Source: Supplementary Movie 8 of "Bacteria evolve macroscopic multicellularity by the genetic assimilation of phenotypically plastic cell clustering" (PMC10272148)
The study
The authors propagated E. coli MG1655 for 50 days with daily transfers designed to favour cells growing in clusters over free-floating (planktonic) cells, while lowering the NaCl in the broth in steps from 6% to 3%. Five replicate populations evolved in shaken tubes (S lines) and five in resting tubes (R lines). One clone per population was then tested at habitual (0.5% NaCl) and high (6% NaCl) salinity.

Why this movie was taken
It documents the growth of the R-line clones at high salinity, in unshaken glass tubes of LB broth. Five tubes stand side by side, taken to be one for each clone R1 to R5; the tubes carry no labels, so the left-to-right order is not certain. It is ordinary macroscopic photography with no fluorescent readout. One picture was taken every 4 min and played at 16 frames per second; the file contains repeated frames. No clock or scale bar is shown.

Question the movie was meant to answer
In what form does bacterial growth appear in each tube at high salinity, where and how does it change over time, and do the five clones differ?

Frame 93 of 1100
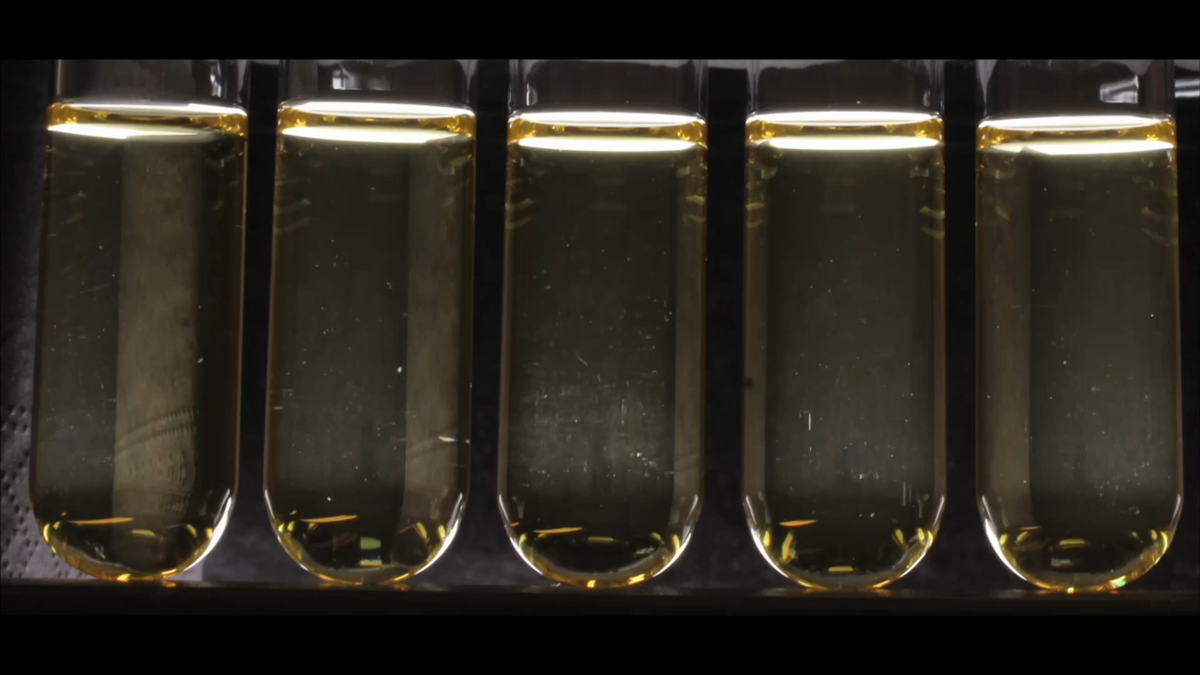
Each tube holds a clone of *E. coli* that should still be in lag or dividing at densities too low to see: the broth is transparent in all five, with no turbidity, no film at the air-liquid surface and no deposit on the rounded bottom. The fine specks and streaks could be marks on the glass; only movement or growth would identify any as cell clumps.

At 6% NaCl, water leaves the cells and turgor falls. From other work, *E. coli* responds by taking up potassium, accumulating glutamate and trehalose, and importing proline or glycine betaine from the medium, which slows growth and probably prolongs lag. Without shaking, oxygen enters only through the surface and is soon consumed below once cells become dense.

Growth can therefore take several forms. Planktonic cells would scatter light as an even haze. Cells held together by adhesins or matrix, such as curli fibres or cellulose, could form flocs that sink, attach to the glass, or build a pellicle near the oxygen. Selection favoured clustering, but the underlying mechanism in these clones cannot be read from photographs. The experiment asks which form each clone adopts under salt stress, and whether five independently evolved lineages arrived at the same one.

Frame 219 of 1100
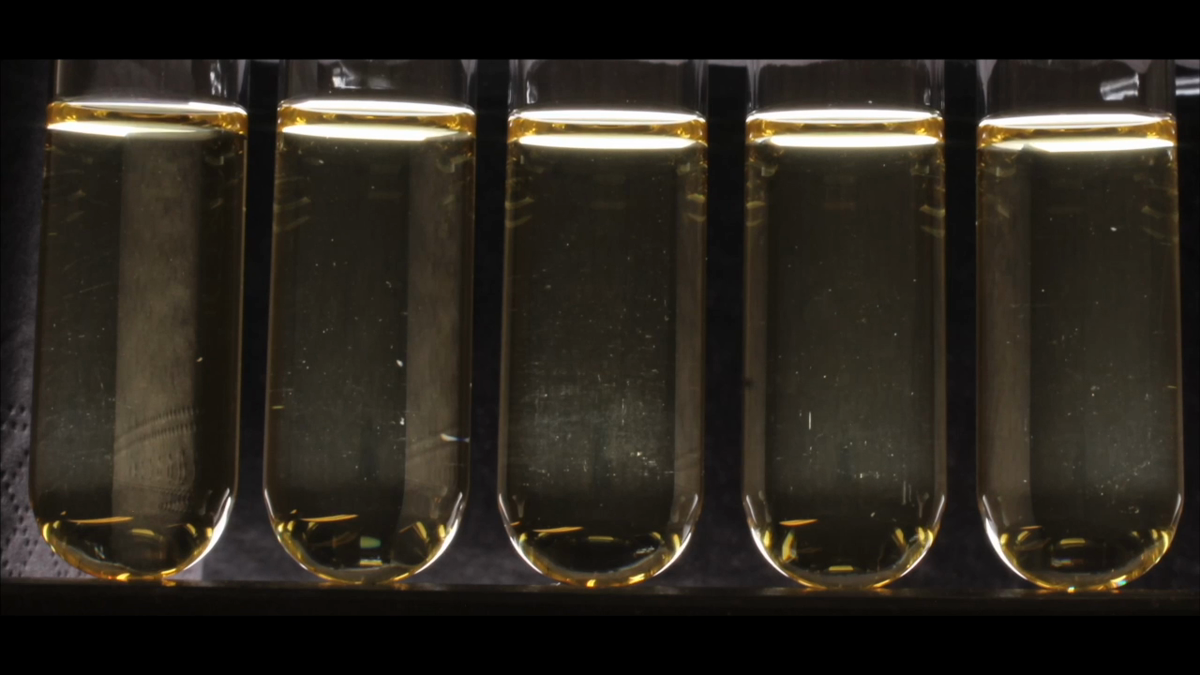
The clones still show no population-scale growth. The broth stays as transparent as before in all five tubes, with no pellicle at the surface and no sediment on the rounded bottom, so salt-stressed cells are probably still adapting or dividing below visible density. The interval lasts about 4 h, allowing for the repeated frames.

What is new concerns the specks. Most keep their positions and so belong to the glass, but a few in the second and fifth tubes appear in different places from frame to frame, so they are suspended in the liquid. The fifth tube now has a fairly bright one high in the broth. These could be small clumps of cells carried by slow convection, as expected if daughters stay attached, but dust or medium particles would drift the same way. They have not clearly multiplied or accumulated at the bottom, so a difference between clones cannot yet be claimed. Steady enlargement would point to living aggregates.

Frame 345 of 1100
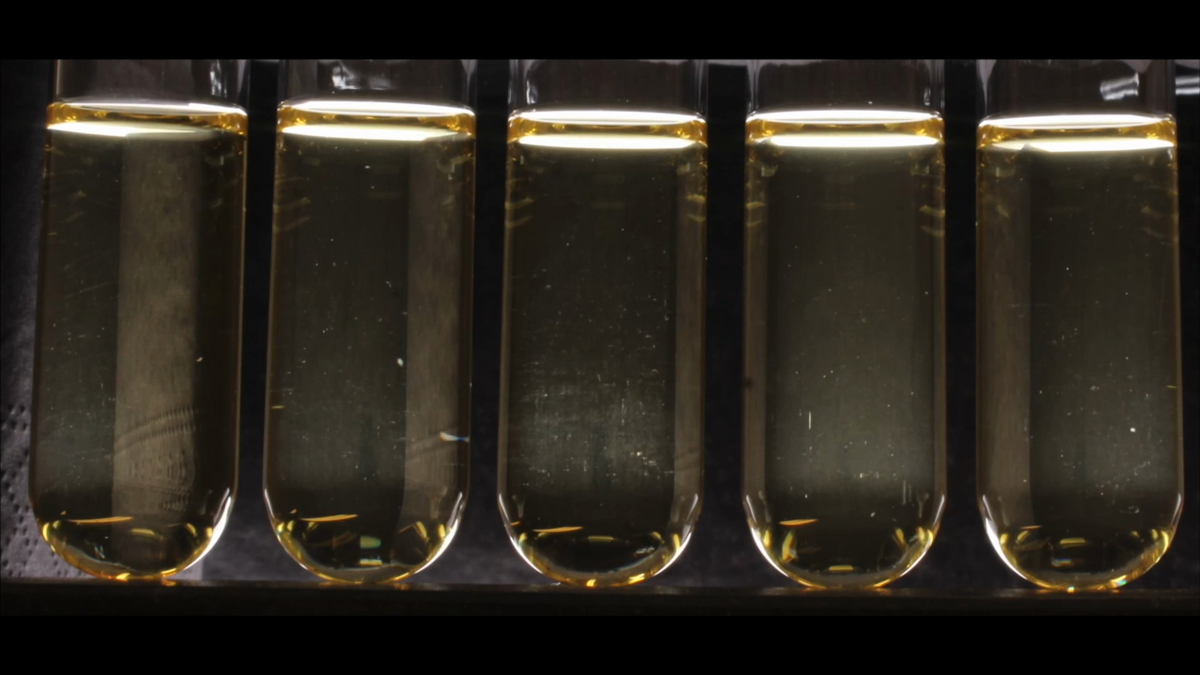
The clone in the fourth tube is the first to reach visible density, and it does so as dispersed growth. Its broth turns faintly cloudy, gradually, mostly over the second half of the interval, while its neighbours stay nearly clear. A smooth haze without new grains means the light is scattered by single cells or clusters too small to resolve. It looks stronger low in the tube, but the lower broth was already brighter before growth, so this need not mean that cells are settling.

These cells have probably restored turgor with compatible solutes and left lag sooner, though a larger inoculum or faster division at high salt would look the same. The steady rise fits successive doublings crossing the detection limit.

The other four clones show no definite turbidity, and no tube has a pellicle or sediment. Suspended specks still drift in the second and fifth tubes, but they have neither clearly enlarged nor multiplied, so dust remains as plausible as cell clumps.

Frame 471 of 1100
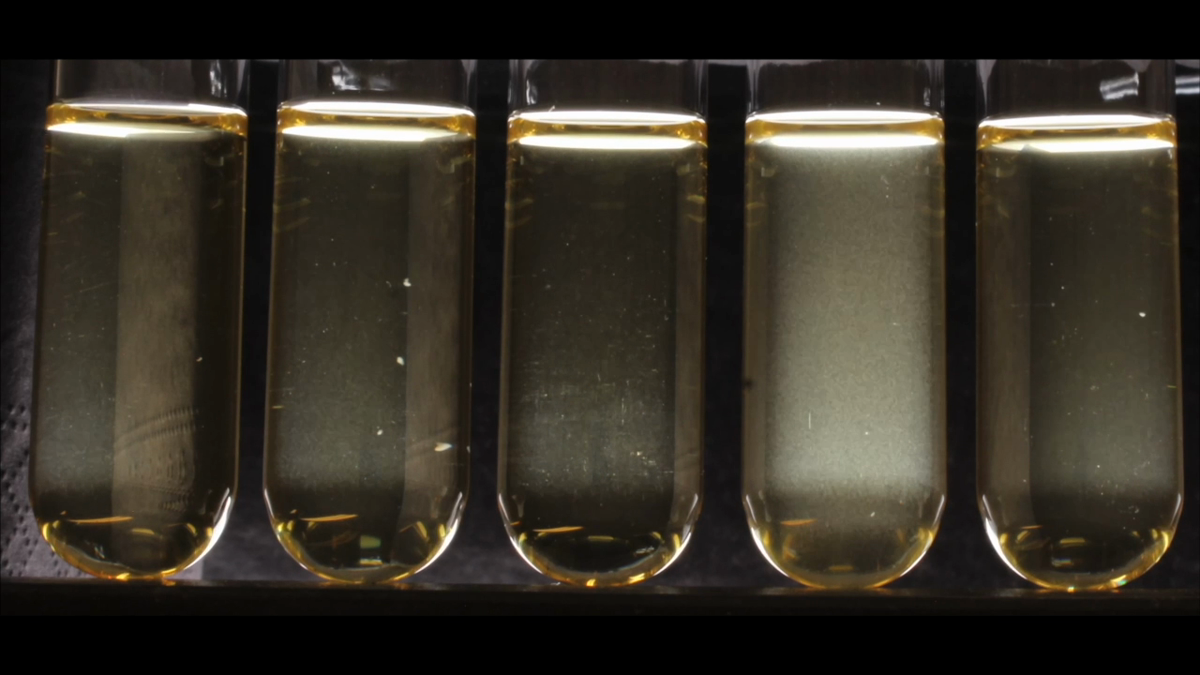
The clone in the fourth tube is multiplying throughout the broth and has pulled well ahead of its neighbours. Its turbidity rises throughout and faster toward the end, as expected when each doubling adds more scattering cells than the last. Its osmoprotected cells evidently still have enough nutrients, probably using oxygen near the surface and fermentation or other anaerobic metabolism below.

The haze, which I called smooth, has become finely granular. This suggests that many cells now sit in tiny suspended clusters, although image noise could add to the texture. If clusters are present, they are too small to settle quickly: no distinct sediment or pellicle has formed.

The other four clones have now also left the invisible phase. Each has brightened about as much as the fourth had by the start of this interval, so they trail it by roughly 4 h; the second is slightly ahead and the third slightly behind. The difference is thus in timing, from a shorter lag, faster division or a larger inoculum.

The second clone may also be clumping. Brighter, larger flecks now drift through its broth, while another has kept its place since the first frames and is probably stuck to the glass. Sticky cell flocs are becoming more plausible than dust, but steady enlargement is not yet shown.

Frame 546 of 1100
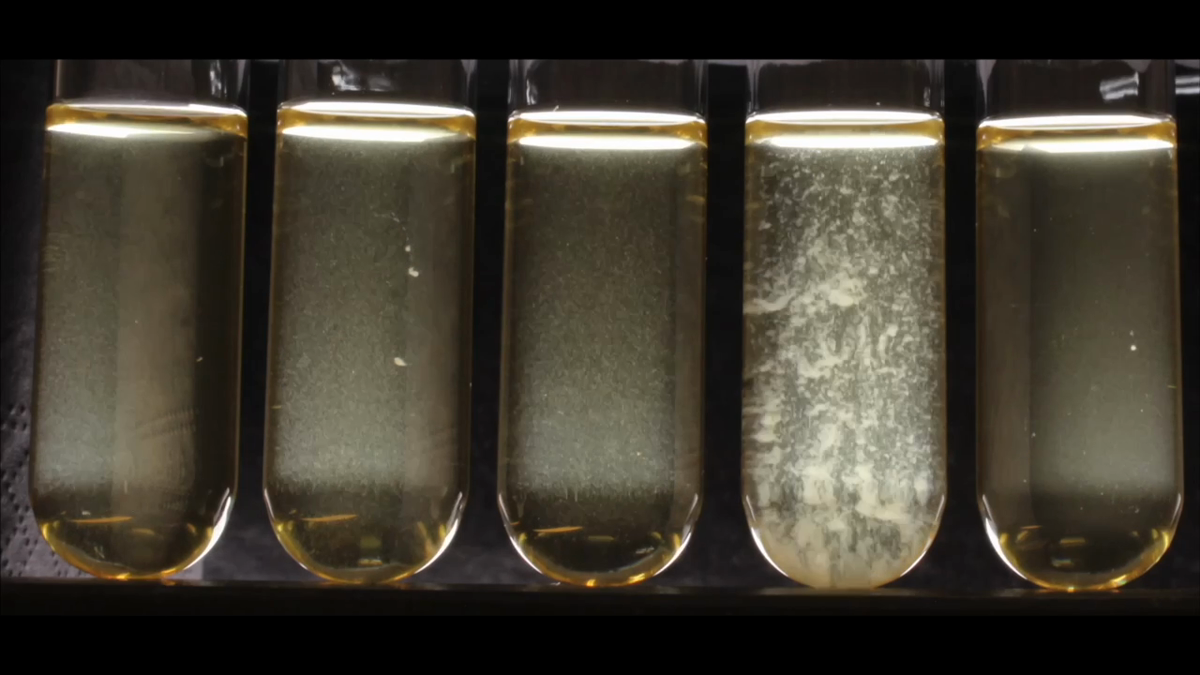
The fourth clone has switched from a cloudy suspension to massive flocculation. Its haze coarsens over about an hour, and a drifting thread with a dense head appears while the rest is still grainy, so the first cohesive strand precedes the general collapse. Then, within about 20 min, the grains merge into ragged flocs, with clearer broth between them and pale deposit gathering in the rounded bottom. Division alone would not clear the broth, and this is far faster than cells could double, so existing cells must be sticking together. The earlier granularity was therefore probably real clustering, and "dispersed growth" described only this clone's early phase.

The acceleration fits collision-driven aggregation: dense clusters meet often, and larger flocs sink and sweep up smaller ones. High salt weakens charge repulsion between cells, but adhesins or matrix probably hold them; induction near stationary phase could also contribute. Some masses may cling to the glass. No pellicle is evident.

The other clones lag behind: the second and third are now clearly turbid and finely granular, the first fainter, and the fifth smoother. The second's few flecks have not seeded widespread flocculation.

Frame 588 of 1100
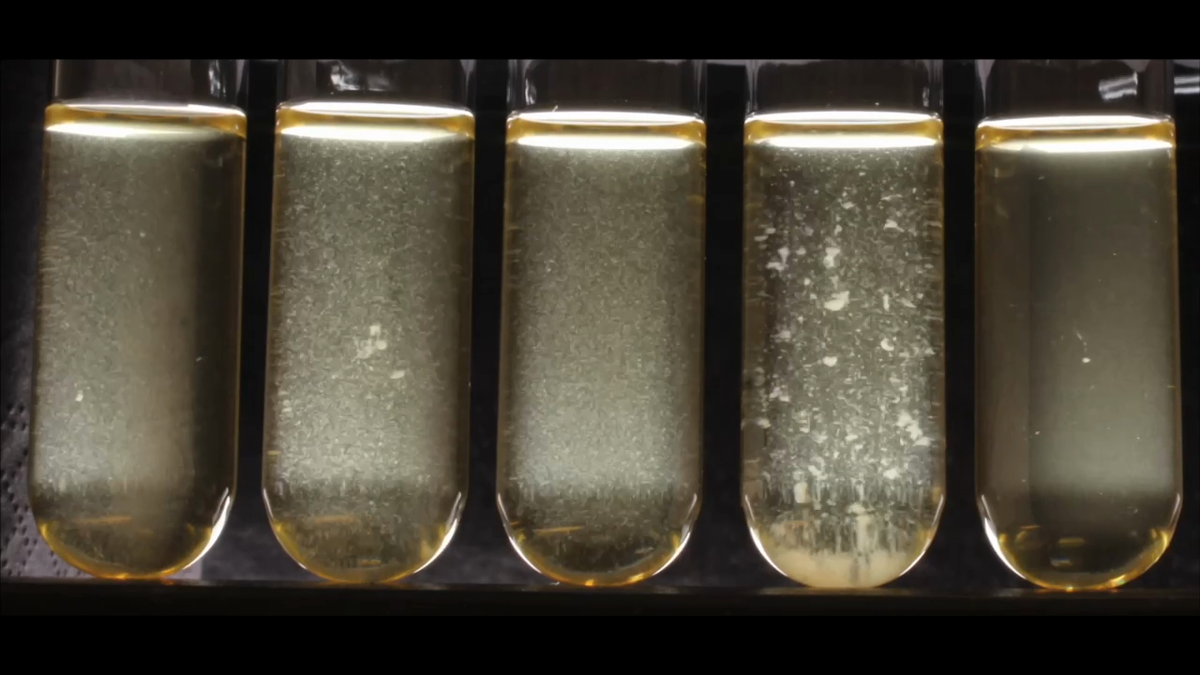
The fourth clone is packing its aggregates: the ragged masses give way early in the interval to fewer, compact, separate flocs, while pale cell deposit persists in the rounded bottom. Sticking on contact, sinking of the heaviest masses and perhaps tearing by flow would all produce this. Fine grains remain between the flocs, so clumping is incomplete. Flocs still occur at every height, so something opposes settling, probably slow convection; trapped fermentation gas could help, but no bubbles are evident.

The second clone shows the same circulation: its flecks sink, rise and sink again, sometimes joined by thin strands, and now form a larger group. Together with the fifth clone's fleck, which has gained a short trailing thread, this favours cohesive living material over dust.

The first three clones are still multiplying, their turbidity rising with distinct grains; coarsening is clearest in the second, which may be starting to flocculate. The fifth clone thickens more slowly and stays smooth, so its cells appear mostly dispersed.

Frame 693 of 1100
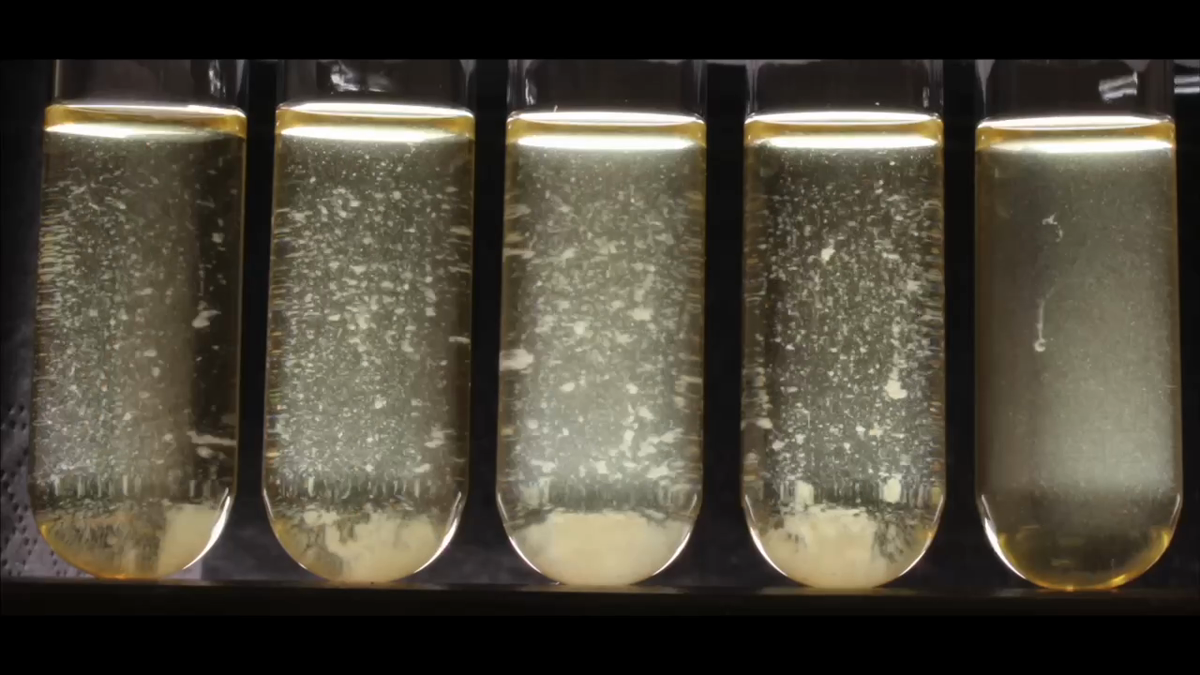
The first three clones now flocculate as the fourth did, so at least four independently evolved lineages reach the same form of growth at high salt. The second clone collapses first and drops cells into the rounded bottom; the first and third follow in less than about 2 h. Their grains merge into ragged masses, the heaviest sink, and thick pale sediment builds up. The third clone forms the fullest deposit. In the first clone, a tall rope rises from the deposit along one side, arches over and is lost again within about 2 h; its sediment also lies mostly on that side, as if flow swept flocs there.

Sedimentation then slows, and many smaller flocs stay at every height. In the first four tubes more and more of them hold exactly the same place, so cells are probably adhering to the glass as well as settling; only the rest still circulate. The fourth clone adds to its sediment.

The fifth clone grows denser yet stays largely smooth, with no sediment. It now scatters more light than the first three did when they were already visibly granular, so density alone may not trigger flocculation; its cells may adhere less or later. Its drifting fleck has drawn out into a long thread, consistent with a cohesive, growing strand of cells and matrix. No clone shows a pellicle.

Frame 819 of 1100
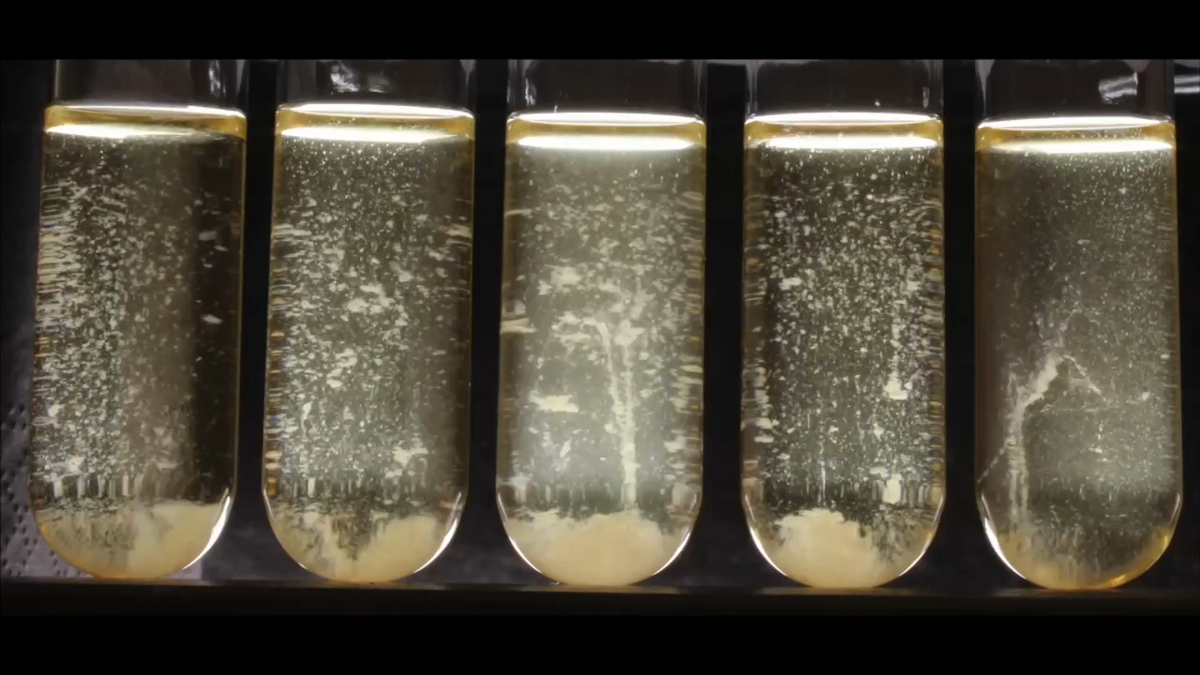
The fifth clone now flocculates too, so it was later rather than non-adhesive, and all five lineages clump at high salt. Fine grains spread through its broth while the turbidity is still rising. A drifting thread with a dense head then thickens and lengthens on each pass; within about 40 min its head sinks to the rounded bottom while its tail streams upward, leaving a tall rope that soon branches. The drifting thread thus became the rope. It probably collected grains as it moved, and the broth clears afterwards while a thin, cloudy deposit starts below. The rope bends, splits and re-forms without dispersing, so its cells must be bound cohesively, probably by adhesins or matrix. Rising flow, or perhaps trapped gas, may hold it up.

The third clone later raises a similar strand from its sediment, as the first did for a time, so ropes are not unique to the fifth.

In the first and fourth tubes most of the fine flocs now keep one fixed pattern, and two large masses in the fourth never move, which indicates attachment to the glass. The second and third have both fixed and circulating flocs. A few flecks collect at the fourth clone's surface, but no pellicle is evident.

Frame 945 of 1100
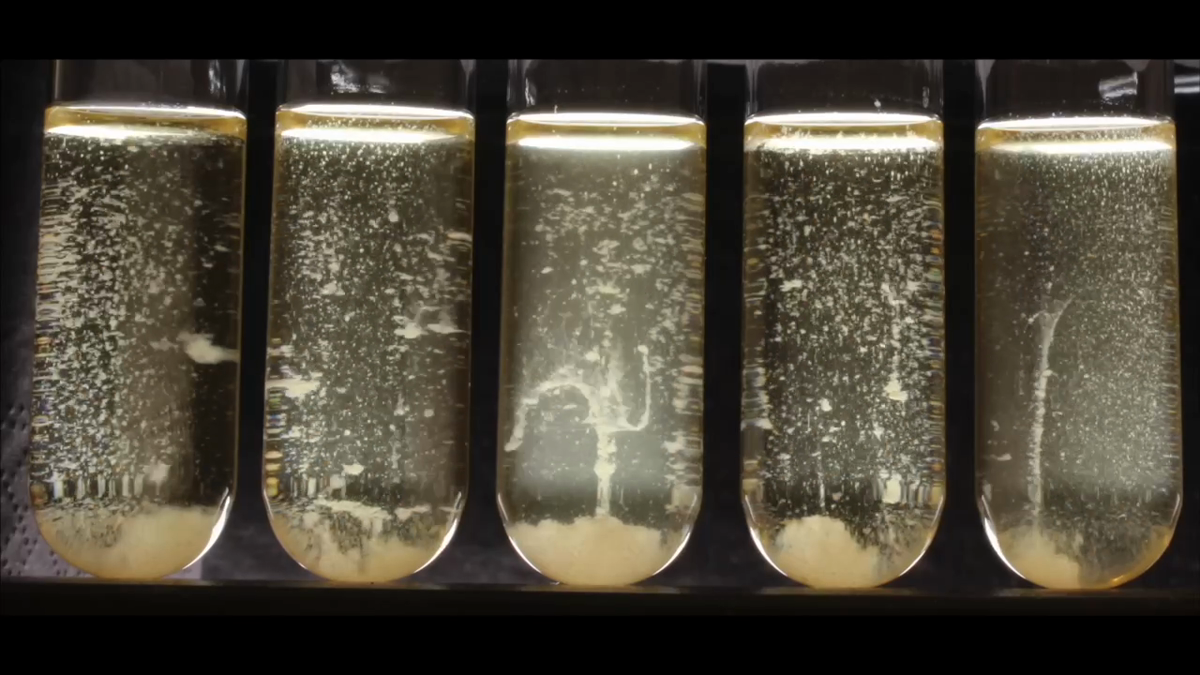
The aggregates are now being consolidated and reshaped more than newly formed. In the third clone, the strand becomes a trunk with two arms that arch outward and droop, holds that fountain shape for much of the interval, then one arm bends up again. Drooping arms argue against the trapped gas I suggested earlier: a slow rising plume, with return flow toward the glass, probably supports the trunk. In yeast clusters, metabolism itself drives such buoyant flows [PMC12180493]; whether it does here is a guess. The trunk's persistence again implies cohesive binding by adhesins or matrix.

The second clone shows how sediment is built: flocs join into a large mass, which sinks and flattens onto the deposit, while another, hugging the glass, enlarges as it creeps down the wall. The first clone's mass enlarges but barely descends, so flow or attachment to the glass may hold it.

The fifth clone gathers its branched rope into one bending stalk and clearly thickens its deposit, catching up with the first.

The fourth clone adds growth in a new place: a pale, ragged deposit thickens along the air-liquid surface, where oxygen enters. It is at least a surface ring; a continuous pellicle cannot be told from the side. Most fine flocs in the first and fourth tubes stay fixed on the glass, and the third's lower broth stays hazy, so capture remains incomplete.

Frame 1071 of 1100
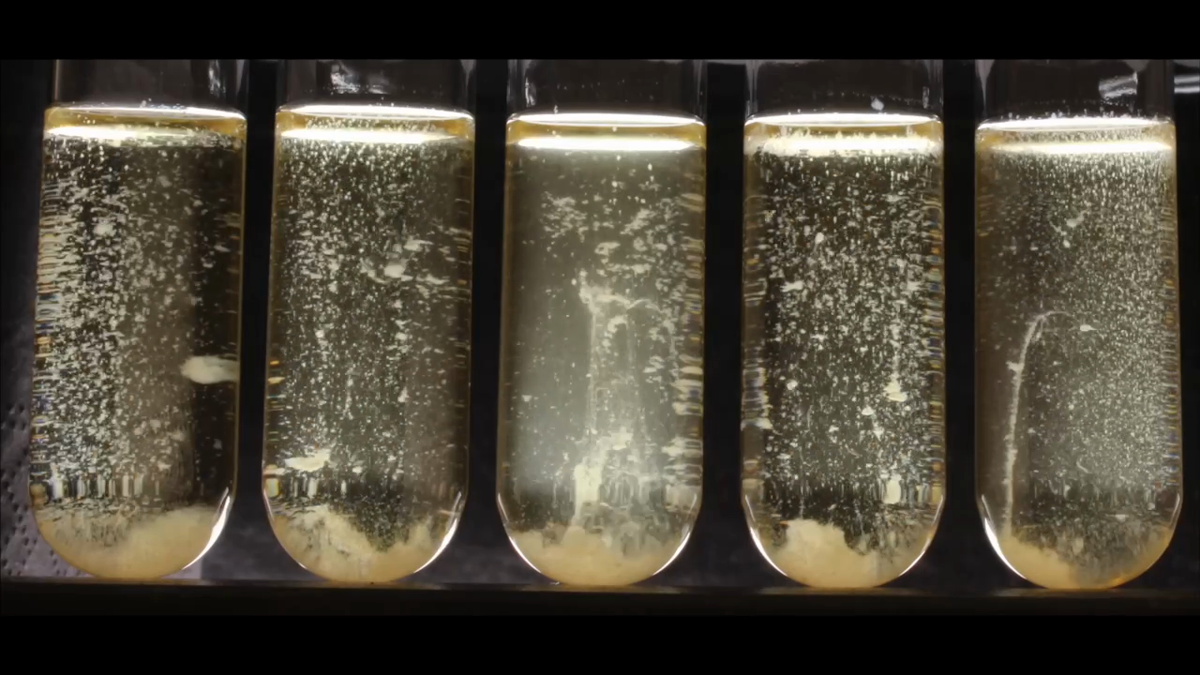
The clones have finished the switch to clumped growth, and what changes now is mostly how bound cells are rearranged. In the third clone, the drooping arm lengthens toward the sediment and forms an arch. The arch broadens over a pocket of clearer broth while thin veils build up above it, then sinks and breaks up within the last quarter of the interval, leaving a short stump and a fine strand reaching high in the broth. The sediment beneath lowers on the arch side, so rising flow may be peeling cohesive material off the deposit. The structure bends and tears without dissolving, as expected of cells tied by matrix or adhesins, yet persistent haze shows that many cells remain uncaptured.

The second clone briefly forms a vertical strand down to its deposit, then loses it, while its wall mass keeps sliding down the glass. The first clone's mass enlarges, creeps down a little and then stops, which favours attachment to the glass over support by flow. The fifth clone's stalk persists, leaning toward the wall.

The fourth clone's bulk changes little, but its pale deposit at the air-liquid surface grows into a ragged band, and finer flecks gather at the surface in the first, second and fifth tubes. Surface growth is therefore a second, slower form of clustering, though not clearly a continuous pellicle.

